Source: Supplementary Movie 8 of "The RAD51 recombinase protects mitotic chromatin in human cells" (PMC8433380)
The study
The authors use cultured human cells to ask whether RAD51 acts in DNA synthesis that takes place during mitosis, and whether incompletely replicated DNA affects how cells go through mitosis. They use drugs, RAD51 variants and live confocal microscopy.

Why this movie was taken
It is one of a set filmed under different drug treatments. U2OS cells express mCherry-tagged histone H2B (chromatin, shown red) and GFP-tagged Lamin B1 (nuclear lamina, shown green). They were synchronised by double thymidine block, released into S phase without aphidicolin, held at the G2/M boundary for 12 h with the CDK1 inhibitor RO3306, then released. Directly after release, 2 µM aphidicolin, an inhibitor of B-family DNA polymerases, was added and kept on during filming. Single merged panel; images every 5 min; the printed clock runs from 0 to 220 min. Scale bar 5 µm.

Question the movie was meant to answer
How does a cell that had no aphidicolin in S phase behave after release into the drug, and what is the timing of any changes in its chromatin and nuclear lamina?

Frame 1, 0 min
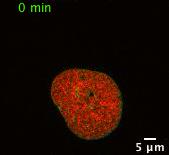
This U2OS cell is poised at the end of G2, with its genome still enclosed in an intact nucleus. H2B-mCherry marks the chromatin, and GFP-Lamin B1 marks the filament meshwork lining the inner nuclear membrane. Normally, CDK1-cyclin B drives mitotic entry: condensin compacts the chromosomes, while phosphorylation disassembles the lamins so that spindle microtubules can reach the kinetochores. After anaphase, phosphatases reverse this and a lamina re-forms around each daughter nucleus. RO3306 held CDK1 off for 12 h, and its washout should lift that block within minutes.

Aphidicolin now inhibits polymerases alpha, delta and epsilon. Because this cell replicated without the drug, bulk synthesis should be complete, so the experiment asks whether blocking late or mitotic synthesis alone alters its passage through division.

At time 0, Lamin B1 forms a thin, unbroken rim, and H2B fills a nucleus almost 30 µm across, a size that fits a replicated genome after a long G2 hold. The chromatin is coarse, with denser patches and streaks but no separate chromosomes, so condensation has at most begun. H2B-poor gaps are probably nucleoli, and a short internal Lamin B1 streak is probably an envelope fold.

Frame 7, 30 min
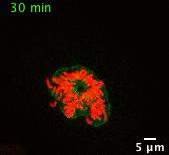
The cell has gone through prophase and broken down its nuclear envelope, so CDK1 became active after washout and aphidicolin did not prevent mitotic entry. Condensation started slowly: H2B only coarsened over the first 15-20 min, then resolved into separate, thread-like chromosomes by 25 min, many lying against a still continuous Lamin B1 rim. This late acceleration fits rising cyclin B-CDK1 activity driving condensin.

The lamina gave way between 25 and 30 min, but it has ruptured rather than dispersed. Its smooth rim is now a broken, wrinkled shell, and a few chromosomes lie at or beyond its edge, so it no longer confines them. Nearly all the Lamin B1 still sits inside the former nucleus, mixed with the chromosomes, and only a trace has reached the cytoplasm. The other chromosomes have drawn inward into a compact mass around an H2B-poor centre, as in early prometaphase, when dynein and spindle microtubules gather chromosomes around the forming spindle. Microtubules are unlabelled, so the spindle is inferred. Lamin B1 signal in that hole is probably envelope remnants or released lamin. No metaphase plate has formed yet.

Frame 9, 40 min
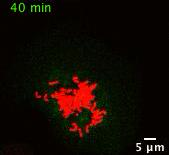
The cell is in prometaphase: its lamina is dispersing into the cytoplasm while its chromosomes are gathered toward a plate. The ruptured Lamin B1 shell is reduced to faint arcs by 35 min and gone by 40 min, as the haze beyond the chromosomes about doubles from its 30-min level. Dispersal is not quite complete, because Lamin B1 stays denser among and just around the chromosomes than in the outer cytoplasm. B-type lamins stay farnesylated, so in other cells they largely remain on membranes that merge into the ER, and both the haze and the remnants probably reflect that.

H2B shows much of the chromatin packed into one dense, irregular mass that has filled the former central hole. Several chromosomes remain scattered to one side, and others curve around a second H2B-poor clearing, which was a gap between chromatin lobes at 30 min and still holds Lamin B1. This clearing may be a spindle pole with uncongressed chromosomes and envelope remnants around it, though without a microtubule marker that is a guess.

Incomplete alignment only 10-15 min after envelope breakdown is within normal timing, so aphidicolin shows no clear effect yet.

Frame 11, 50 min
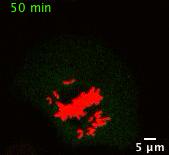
The spindle is now bi-orienting most chromosomes: between 40 and 45 min the irregular H2B mass narrowed into a bar, and by 50 min it is a recognisable plate about 20 µm long. Chromosomes remain off both faces, with about three on one side and a larger cluster on the other that separated from the main mass by 45 min. The Lamin B1 haze is thinner in the gaps flanking the plate, as expected if a bipolar spindle excludes the membranes carrying it. This supports the spindle inference and makes the earlier clearing more likely a half-spindle region than a pole itself.

The stragglers are probably near the poles, waiting for CENP-E and other motors to bring them to the plate. In other cells, unattached kinetochores sustain the spindle checkpoint, which would hold off anaphase here. At 20-25 min after envelope breakdown this is still late prometaphase, and U2OS cells often align imperfectly, so a delay cannot yet be blamed on aphidicolin.

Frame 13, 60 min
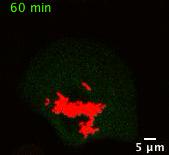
The spindle is turning as a unit while it draws in some of the remaining chromosomes. Between 50 and 60 min the plate swings through about 35-40°, and the stragglers on both faces sweep round with it in the same direction. This shared rotation suggests that plate and stragglers are held by one spindle, probably turned by cortical dynein pulling on astral microtubules.

Congression advances more slowly. The loose cluster has tightened and, since 55 min, joins the plate through a chromatin arm, which may be chromosomes travelling in or simply overlapping. At the plate's end, one of two nearby chromosomes appears to have joined. A lone chromosome still lies 7-8 µm off the opposite face, about as far out as before, so it probably remains near a pole.

Sister chromatids have not separated and Lamin B1 stays dispersed, consistent with an active spindle checkpoint and high CDK1. At 30-35 min after envelope breakdown, alignment is lagging somewhat, but that could reflect the prolonged RO3306 hold as well as aphidicolin.

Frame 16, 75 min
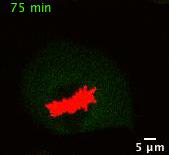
The cell has completed congression and reached metaphase, so aphidicolin has not prevented bi-orientation of its chromosomes. The large cluster closes on the plate by 65 min, is reduced to a protrusion from it by 70 min and is absorbed by 75 min. The chromosome at the plate's end touches it by 70 min. The lone chromosome off the opposite face is gone by 65 min; travelling 7-8 µm in 5 min fits CENP-E-driven congression, though it could have left the focal plane.

H2B now forms one compact plate about 22 µm long, with Lamin B1-poor zones on both faces, as expected for two half-spindles. Between 65 and 75 min the plate swings back by roughly 30°, undoing most of the turn it made from 50 to 60 min. The spindle is therefore rocking rather than rotating steadily, probably as cortical dynein pulls on its two poles unequally while attachments and cell shape change.

Sisters remain together and Lamin B1 dispersed, so CDK1 is probably still high while the last attachments satisfy the checkpoint. Alignment took 45-50 min from envelope breakdown. The vehicle-treated cell filmed for the same study aligned in about 15-20 min after the same RO3306 hold, so this alignment is slow, but one cell of each cannot assign the cause.

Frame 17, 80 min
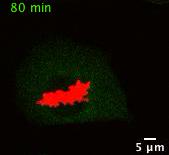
The cell is holding in metaphase, with its spindle still keeping the chromosomes aligned and no sign of anaphase. H2B remains one continuous plate between two Lamin B1-poor half-spindle zones, with no split along its length. Sister chromatids are therefore still joined, and cohesin has probably not yet been cleaved by separase. Lamin B1 remains a diffuse haze with no rim on the chromatin, as expected while CDK1 stays active.

The earlier rotation has nearly stopped. The plate has shifted 3-4 µm, but the cell's edges moved similarly, so this is mostly whole-cell or stage movement rather than spindle repositioning. Its slightly bent, ragged outline, with short chromosome arms projecting at the ends, fits ordinary kinetochore oscillation and arm flexibility.

At 50-55 min after envelope breakdown, the checkpoint may still be sensing a few imperfect attachments, or the anaphase-promoting complex may already be degrading securin and cyclin B; neither can be seen here. Only about 5 min after full alignment, this does not yet show an aphidicolin-induced metaphase delay.

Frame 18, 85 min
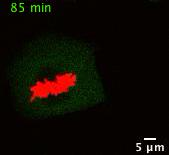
The cell remains in metaphase, with its spindle still holding the sister chromatids together at the equator, while the cell body around it rounds up. H2B forms one unsplit plate flanked by Lamin B1-poor half-spindle zones, and no lamina is forming on the chromatin, consistent with intact cohesion and CDK1 still active.

The plate has become slightly more compact, shortening from about 23 to 20 µm as most of the arms projecting from its ends drew in; one short arm still protrudes at one end. This probably reflects spindle forces and arm movements tidying the alignment, though a small tilt or focus change could also shorten its profile.

The plate moved about 6 µm with the cell and barely turned. The angular side of the cell drew in by about 9 µm while the opposite side advanced about 4 µm, and the cell's footprint shrank by about 15%. This is real retraction and late mitotic rounding, because stage drift alone would not shrink the footprint.

About 10 min after full alignment and 55-60 min after envelope breakdown, anaphase has not begun. Checkpoint signalling may be unsatisfied, or securin and cyclin B may still be degrading, so an aphidicolin-induced delay remains unproven.

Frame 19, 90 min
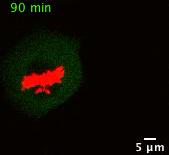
Chromatin has come out of the metaphase alignment on one side: two short H2B bodies, each about 3 µm long, now lie 2-3 µm off the middle of one plate face, joined to it by a faint H2B strand. The main plate remains unsplit and nothing comparable appears on the opposite face, so this is not normal anaphase. Lamin B1 is still dispersed, consistent with high CDK1.

The pair may be two chromosomes, or one chromosome with its arms splayed. They may have lost stable attachment and been pulled poleward, or moved into focus from another plane, in which case my claim of complete alignment at 75 min was premature. Local cohesion loss is less likely this early, and the strand could be a trailing arm rather than stretched, under-replicated DNA.

An unattached kinetochore here would sustain the checkpoint. The cell has also drawn in its angular corner, suggesting further mitotic rounding. A link to aphidicolin remains unproven.

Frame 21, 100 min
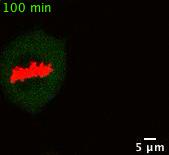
The cell has restored its alignment and is still in metaphase. The two H2B bodies that lay off the plate at 90 min are gone by 95 min and do not reappear by 100 min. They probably moved back 2-3 µm, within the range of congression or large chromosome oscillations, though they could have left the focal plane. Such a brief excursion argues against lasting cohesion loss, and weakens the idea that the faint strand was stretched DNA.

The plate stays about 18-20 µm long and unsplit. One end is forked at 95 min and compact at 100 min, when short chromatin knobs project from the face opposite the earlier excursion. These shifting 1-2 µm irregularities fit arms moving while kinetochores are still under spindle tension. Lamin B1 has not re-formed on the chromatin, so CDK1 probably remains active.

At 70-75 min after envelope breakdown, this mitosis is prolonged: the vehicle-treated cell filmed for the same study, also held in RO3306, entered anaphase 25-35 min after envelope breakdown. Intermittent attachment defects sustaining the checkpoint are a plausible cause. Aphidicolin may contribute, but one cell per condition cannot separate it from incomplete RO3306 washout or cell-to-cell variation; in other U2OS cells, partial CDK1 inhibition alone delays mitosis by over an hour [PMC4589785].

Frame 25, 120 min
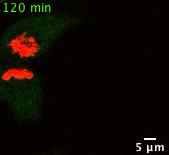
The cell has satisfied its checkpoint and divided its chromosomes, so aphidicolin delayed anaphase at most and did not block it. Between 105 and 110 min, 75-85 min after envelope breakdown, the single H2B plate splits into two sets about 9 µm apart, implying that the APC/C triggered securin loss and separase cleaved cohesin. The cell is already pinched between them at 110 min, as expected when CDK1 falls and RhoA drives the contractile ring.

Separation reaches about 12 µm by 115 min, then stalls. Chromosome arms trail between the sets at 110 min, and one faint H2B strand persists at 115 min but is gone by 120 min. It could be a lagging arm or a brief bridge of entangled or under-replicated DNA; bridges lacking histones would be invisible.

Lamin B1 has begun to return to the chromosomes. It is no higher on them than in the cytoplasm at 110 min and barely so at 115 min, but by 120 min, 10-15 min after anaphase onset, it is about 1.5-fold enriched on both sets and traces an uneven edge around them. This fits phosphatases removing CDK1 phosphates so that lamin-bearing membrane can bind chromatin. One daughter set is a compact crescent curved toward its pole; the other is a ring, probably the same disc tilted toward us, and both daughters are spreading.

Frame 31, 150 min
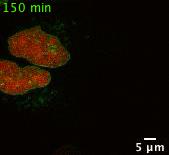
Both daughters have left mitosis and rebuilt their nuclei, so aphidicolin did not prevent chromatin decondensation or lamina reassembly. As CDK1 activity falls, phosphatases let condensin release and lamins polymerise. Lamin B1 on the chromatin reaches about twice its cytoplasmic level by 125 min and outlines almost all the visible edges by 125-130 min, 15-25 min after anaphase onset; by 135-140 min it has thinned into a smooth, distinct rim. The vehicle-treated cell filmed for the same study recovers Lamin B1 on its chromatin over a similar 5-15 min after anaphase, so reassembly here is not clearly delayed. The cytoplasmic haze fades to scattered puncta as Lamin B1 concentrates at the nuclei.

Meanwhile, the H2B sets dim and swell, fastest between 125 and 140 min, as the same chromatin spreads through a larger volume. Nuclear import probably drives this growth: the wholly visible nucleus reaches about 27 µm long. Its earlier ring largely fills in, but from about 135 min a small H2B-poor, Lamin B1-rich spot marks where the ring's centre closed, probably an envelope-lined channel or fold. The sister also holds a few small Lamin B1 puncta.

The nuclei draw close as the daughters respread, but remain separate, with no H2B bridge or clear micronucleus visible. Their irregular outlines, including one notched nucleus, could be ordinary early-G1 shape or follow the slow mitosis; one nucleus is partly out of view.

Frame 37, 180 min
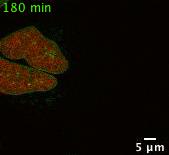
Both daughters are settling into early G1, 70-75 min after anaphase, as their nuclei finish decondensing and then mainly change shape. The coarse H2B blocks present at 150 min become dimmer and more even by about 165-170 min. The wholly visible upper nucleus grows only slightly, from about 27 to 30 µm long, so photobleaching or a thicker nucleus probably adds to the dimming. Lamin B1 keeps a continuous rim on the visible edges while its cytoplasmic puncta fade, consistent with the last membrane-bound pool joining the nuclear envelope.

The notch in one nucleus fills in by 155-160 min, so it was a passing stage of expansion, not a lasting deformity. The other nucleus becomes indented on the side facing its sister, most clearly at 180 min, probably from cytoskeletal forces or crowding as the daughters flatten.

Its internal Lamin B1 spot persists for the whole interval, favouring a stable envelope fold or channel. Smaller Lamin B1 puncta are scattered through both nuclei throughout, so internal lamin is not unique to that spot; they may be minor folds or nucleoplasmic lamin foci. No micronucleus or H2B bridge is visible, though the sister nucleus is partly out of view and the other now reaches the field edge.

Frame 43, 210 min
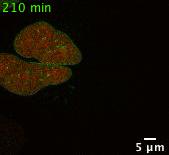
The daughters remain in early G1, about 100-105 min after anaphase, with nuclear expansion essentially finished and only nuclear shape still changing. The upper nucleus, wholly visible from 185 min, stays about 29-30 µm long. H2B is slightly dimmer and Lamin B1 keeps a continuous rim on the visible edges, so neither nucleus shows rupture or premature recondensation.

The indentation facing its sister becomes much shallower by 195-210 min, while the sister develops a waist on its outer side from about 190 min. These reversible changes fit a pliable young lamina yielding to cytoskeletal forces. The nuclei press closer, and Lamin B1 looks stronger where they abut, probably because two rims overlap rather than because they fuse.

The internal Lamin B1 spot stretches into a streak about 4 µm long by 205 min, strengthening the envelope-fold interpretation. Both nuclei shift 5-6 µm, mostly after 200 min, alongside a dim neighbour, suggesting stage drift or collective movement. No H2B bridge or micronucleus is visible, though the sister remains partly out of view.

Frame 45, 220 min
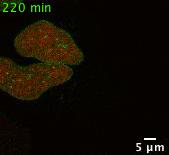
Both daughters remain in early G1, about 110-115 min after anaphase, with decondensed chromatin and nuclei still being reshaped by the cell around them. The sister nucleus bends most: its side facing the upper nucleus becomes concave by 220 min, widening the gap there from about 2 to 4 µm, while its outer waist flattens. The upper nucleus loses its shallow outer dent and becomes more angular. Cytoskeletal pulling and cell spreading probably cause this. Lamin B1 still outlines the visible edges, and the nuclei still abut at one end. The internal Lamin B1 streak becomes a shorter, clumpier patch, as a fold might when tilted or slackened.

Overall, this cell entered mitosis in aphidicolin, aligned slowly, entered anaphase 75-85 min after envelope breakdown, regained Lamin B1 on its chromatin 10-15 min later and had it outlining both nuclei by 15-25 min. Aphidicolin added only after S phase therefore permitted division without a visible lasting bridge or micronucleus. The vehicle-treated cell filmed for the same study took 25-35 min from envelope breakdown to anaphase, so the slow step here was alignment and metaphase, not lamina reassembly; more cells are needed to attribute that delay to the drug.

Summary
This U2OS cell carried its replicated genome from a G2 hold through division and into early G1 in aphidicolin. RO3306 washout presumably freed CDK1. H2B-mCherry chromatin coarsened and resolved into chromosomes by 25 min. The GFP-Lamin B1 shell ruptured between 25 and 30 min, with most lamin still inside the former nucleus, and lost its outline by 40 min as Lamin B1 spread into the cytoplasm.

An unlabelled spindle, inferred from chromosome movement and Lamin B1-poor zones, formed a plate by 50 min. It rocked about 35° one way and back while the last stragglers congressed, with alignment apparently complete by 75 min. The plate then held for about 30 min as the cell rounded, with two small chromatin bodies off one face at 90 min.

Sister chromatids separated between 105 and 110 min, which implies that the checkpoint was satisfied and cohesin cleaved. A thin H2B strand between the sets was gone by 120 min. As CDK1 activity presumably fell, Lamin B1 began to gather on both sets by 120 min, outlined almost all visible edges by 125-130 min and formed a smooth rim by 135-140 min, while the chromatin decondensed. Both nuclei expanded, then mainly changed shape until 220 min.

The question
The movie gives a clear sequence for one cell. After an aphidicolin-free S phase, this cell aligned its chromosomes, divided and rebuilt two nuclei in the drug. Envelope breakdown came at 25-30 min, anaphase 75-85 min later, Lamin B1 return 10-15 min after anaphase onset and an outline on nearly all visible edges by 15-25 min. Chromatin stayed condensed and Lamin B1 off the chromosomes until the sisters separated, so the cell did not leave mitosis prematurely.

Compared with the study's vehicle-treated cell (Supplementary Movie 4), mitosis was slow before anaphase: that cell aligned in about 15-20 min and separated its sisters 25-35 min after envelope breakdown, but regained Lamin B1 on a similar schedule. A cell given aphidicolin only in S phase (Supplementary Movie 5) also held a plate for over an hour. Both comparison cells had the RO3306 hold, so the hold alone is an unlikely explanation. Residual RO3306 (partial CDK1 inhibition delays U2OS mitosis [PMC4589785]), imaging or cell-to-cell variation could still contribute, and polymerase inhibition was not measured. A drug-induced delay is therefore supported, but not proven by single cells.

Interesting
First, alignment was slow, and two H2B bodies left or appeared beside the plate at 90 min. They may reflect unstable kinetochore attachments prolonging checkpoint signalling. Confidence is low to moderate, because focus could explain the bodies. Z-stacks with kinetochore, tubulin and Mad2 markers, with and without aphidicolin and RO3306, would test this. The excursion was brief and reversed, unlike the cell given aphidicolin in both S phase and mitosis (Supplementary Movie 9), whose chromosomes scatter from an aligned plate after about 100 min, as in cohesion loss during long metaphase arrest [PMC3149067].

Second, the H2B strand between the separating sets (110-115 min) could be a lagging arm or a resolving bridge of entangled or under-replicated DNA. Confidence in a DNA-repair meaning is low. Imaging PICH or BLM at shorter intervals, then staining for 53BP1 in G1, would separate these.

Third, an internal Lamin B1 spot marks the wholly visible daughter nucleus from about 135 min, where its ring of chromatin closed, and stretches into a streak by 205 min. It may be an envelope channel formed by that closure, although smaller Lamin B1 puncta dot both nuclei. Confidence is moderate for a fold, low for its origin. A membrane or nuclear pore marker in 3D, followed by electron microscopy, could show both.

